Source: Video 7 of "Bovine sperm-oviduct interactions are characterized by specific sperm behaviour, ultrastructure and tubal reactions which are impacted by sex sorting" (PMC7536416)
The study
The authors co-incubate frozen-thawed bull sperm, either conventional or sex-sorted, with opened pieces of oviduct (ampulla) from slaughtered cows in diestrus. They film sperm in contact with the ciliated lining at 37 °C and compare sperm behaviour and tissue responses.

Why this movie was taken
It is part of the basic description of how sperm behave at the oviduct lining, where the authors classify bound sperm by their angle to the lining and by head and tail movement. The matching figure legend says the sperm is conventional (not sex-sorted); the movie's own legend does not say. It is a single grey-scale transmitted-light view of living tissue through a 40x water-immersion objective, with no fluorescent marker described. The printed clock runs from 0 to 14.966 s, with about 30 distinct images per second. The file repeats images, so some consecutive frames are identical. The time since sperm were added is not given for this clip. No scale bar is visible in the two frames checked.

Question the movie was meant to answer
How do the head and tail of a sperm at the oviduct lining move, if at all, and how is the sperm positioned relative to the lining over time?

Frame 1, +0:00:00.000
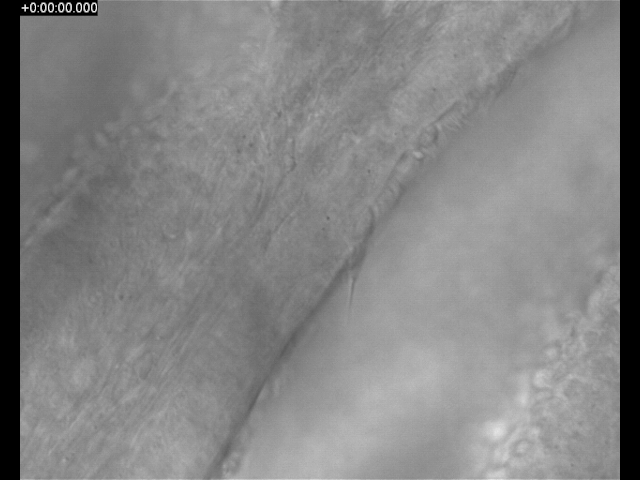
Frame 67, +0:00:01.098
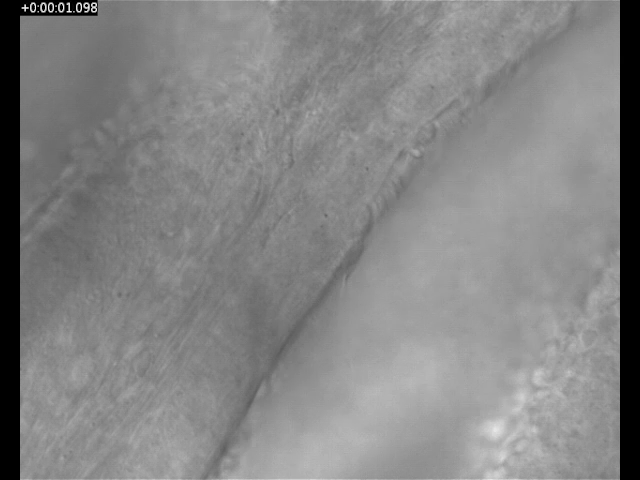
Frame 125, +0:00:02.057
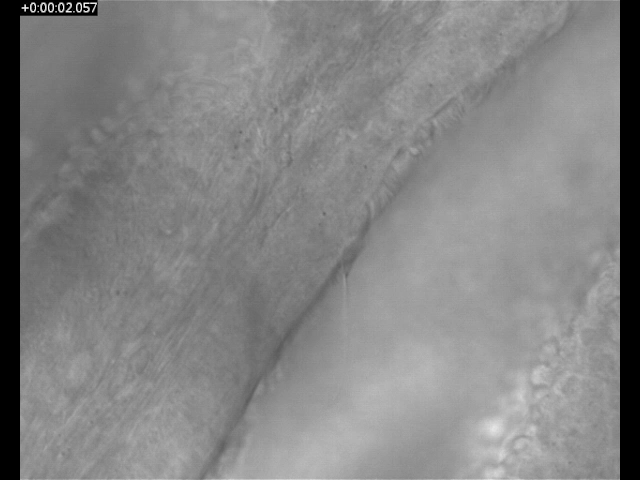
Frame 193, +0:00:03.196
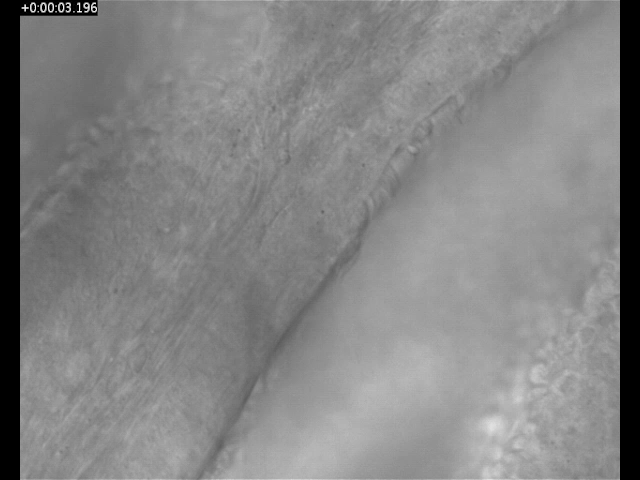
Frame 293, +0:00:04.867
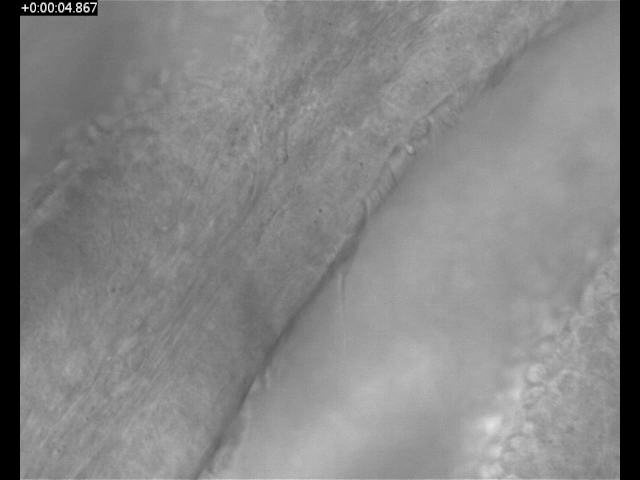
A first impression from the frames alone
A sperm the study calls hyperactive stays bound for 15 s, and its visible tail is mostly a nearly straight thread. Seen: the tail base never leaves its site. In most sharp images (e.g. frames 206, 257, 437, 488, 873) the visible flagellum is straight or gently curved; clear curvature appears only occasionally (frame 360, far part of frame 719, base at frame 853). Known: hyperactivated mammalian sperm usually show deep, asymmetric bends, and hyperactivation is thought to aid release. Inference: either the deep bends lie out of focus or are blocked by the epithelium, or this is vigorous activated beating on a firmly bound head. If it is truly hyperactivated, hyperactivation alone did not detach it within 15 s.

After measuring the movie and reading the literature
Bound sperm's "straight" tail is partly missed motion
One bull sperm stays fixed to the oviduct lining for 15 seconds while its tail beats about 17 to 19 times a second, and its tail looks like a nearly straight thread at least partly because much of each beat is not visible.

First, what cannot be settled: this is one sperm at about 30 images per second in one focal plane. Whether its beat is truly hyperactivated, and why it stays attached, are untested here.

The sperm does stay bound. Once tissue drift is removed, the tail base wobbles by about two pixels and ends within about a pixel of where it began. It does not detach in 14.97 s.

The straight thread is real in sharp images. Continuous traces of 40-100 pixels turn by a median of 10-21 degrees, and only 36 of 185 fitted tail pieces turn more than 30 degrees. To that extent the first reader was right. But sharp images are a selection: 46% of images show a substantial tail in the lumen and 42% show almost none. After background subtraction some of the latter show a short base segment leaning along the lining and, further out, a separate curved arc (frames 19, 345, 355, 387). Forty-three such distal arcs passed a strict test; direction changes from base to arc by a median of 39 degrees, with a tenth near 90. The bend between them is inferred, because it is never seen. Depth, blur and the dark lining could each hide it.

The beat is fast. The printed clock shows steps of 30 or 40 ms, which helps separate true from aliased rates. Visible tail length peaks at 18.6 Hz, then 17.4 Hz, and simulations disfavour 11.4 and 48.6 Hz. Against this, a single sinusoid explains only 15% of the variance, the distal tail has no clear 18.6 Hz peak, some cilia boxes peak nearby, and the late-movie fold is weak.

So the paradox shrinks: more bending is probably present than stills show. The rate leans towards vigorous activated beating, since quoted hyperactivated rates in hamster and monkey are lower, but no bull value was found. Attached and distal pieces bend opposite ways, as an ordinary wave would.

Bound hyperactive sperm are not new. The source paper reports them, some maintaining binding until immotile at 45-60 min, and Fig. 1f prints this very sperm with a nearly straight tail. The one labelled hyperactive sperm in Movie 3 also stays at its site by eye. Modelling predicts adherence or escape by bond strength; induced hyperactivation releases pig sperm from oviduct glycans. What remains new is one cell's beat rate. Interest is low.

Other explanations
1) Vigorous activated rather than hyperactivated beat. For: about 17-19 Hz, small turning in continuous traces; attached pieces bend mostly the opposite way (56% positive, 13% negative) to the detached arcs (86% negative), as in an ordinary travelling wave. Against: inferred large base-to-arc turning; the lining hides one side. About 50%; compatible with the visibility explanation.
2) Tail truly stays low-curvature throughout. For: 149 of 185 fitted pieces turn no more than 30 deg. Against: base-to-arc change median 39 deg and images with a curved arc separate from a leaning base. About 17%.
3) Arcs are other sperm, cilia or debris. For: debris crosses (frames 445-461). Against: arcs lie within the tail's reach and mostly bow one way; few lines in the control box (box differs in size and place). About 8%.
4) Beat is an alias (11.4 or 48.6 Hz). Against: simulated ratios, which assume one steady sinusoid. About 10%.
5) Hyperactivation alone cannot detach a sperm: not testable from one cell in 15 s.

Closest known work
Nearest: PMC7536416 (source, opened, passages): same cell; bound hyperactivated sperm already reported. Left as new: only this one sperm's beat rate and partial tail shape.
PMC5134015 (opened, passages): simulation; hyperactivated sperm adhere or escape by bond strength. Model, not tissue.
PMC9019019 (opened, passages): induced hyperactivation releases pig sperm from immobilised oviduct glycans. Other species and substrate.
PMC4448887 (opened, passages): head-adhered human sperm after 4-AP bend more at lower frequency; quotes about 4-7 Hz for hyperactivated monkey and hamster. Coated glass, room temperature.
PMC7353979 (opened, passages): subtle asymmetry in bull sperm without hyperactivation; no bull rate found in the passages.
PMC11340796 (opened, passages): cattle review; hyperactivation helps detachment, citing mouse work.
PMC3364923: tried, not available; a lead only.

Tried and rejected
Nominal frame times could not separate 11.4 from 18.6 Hz. Peaks near 30 and 40 Hz in pixel spectra are taken as sampling artefacts. A check's 'detached' count was too inclusive and is replaced by the stricter arcs of a check. Movie 3 clock reading failed (steps from -0.9 to +1.0 s), so its spectra are discarded. Micrometre scale not used: the Fig. 1f bar was not reconciled with the movie's aspect ratio. Judging symmetry from bow direction abandoned because the lining hides one side. Not run: assigning each straight or gapped image to a beat phase, and curvature measurement in Movie 3.

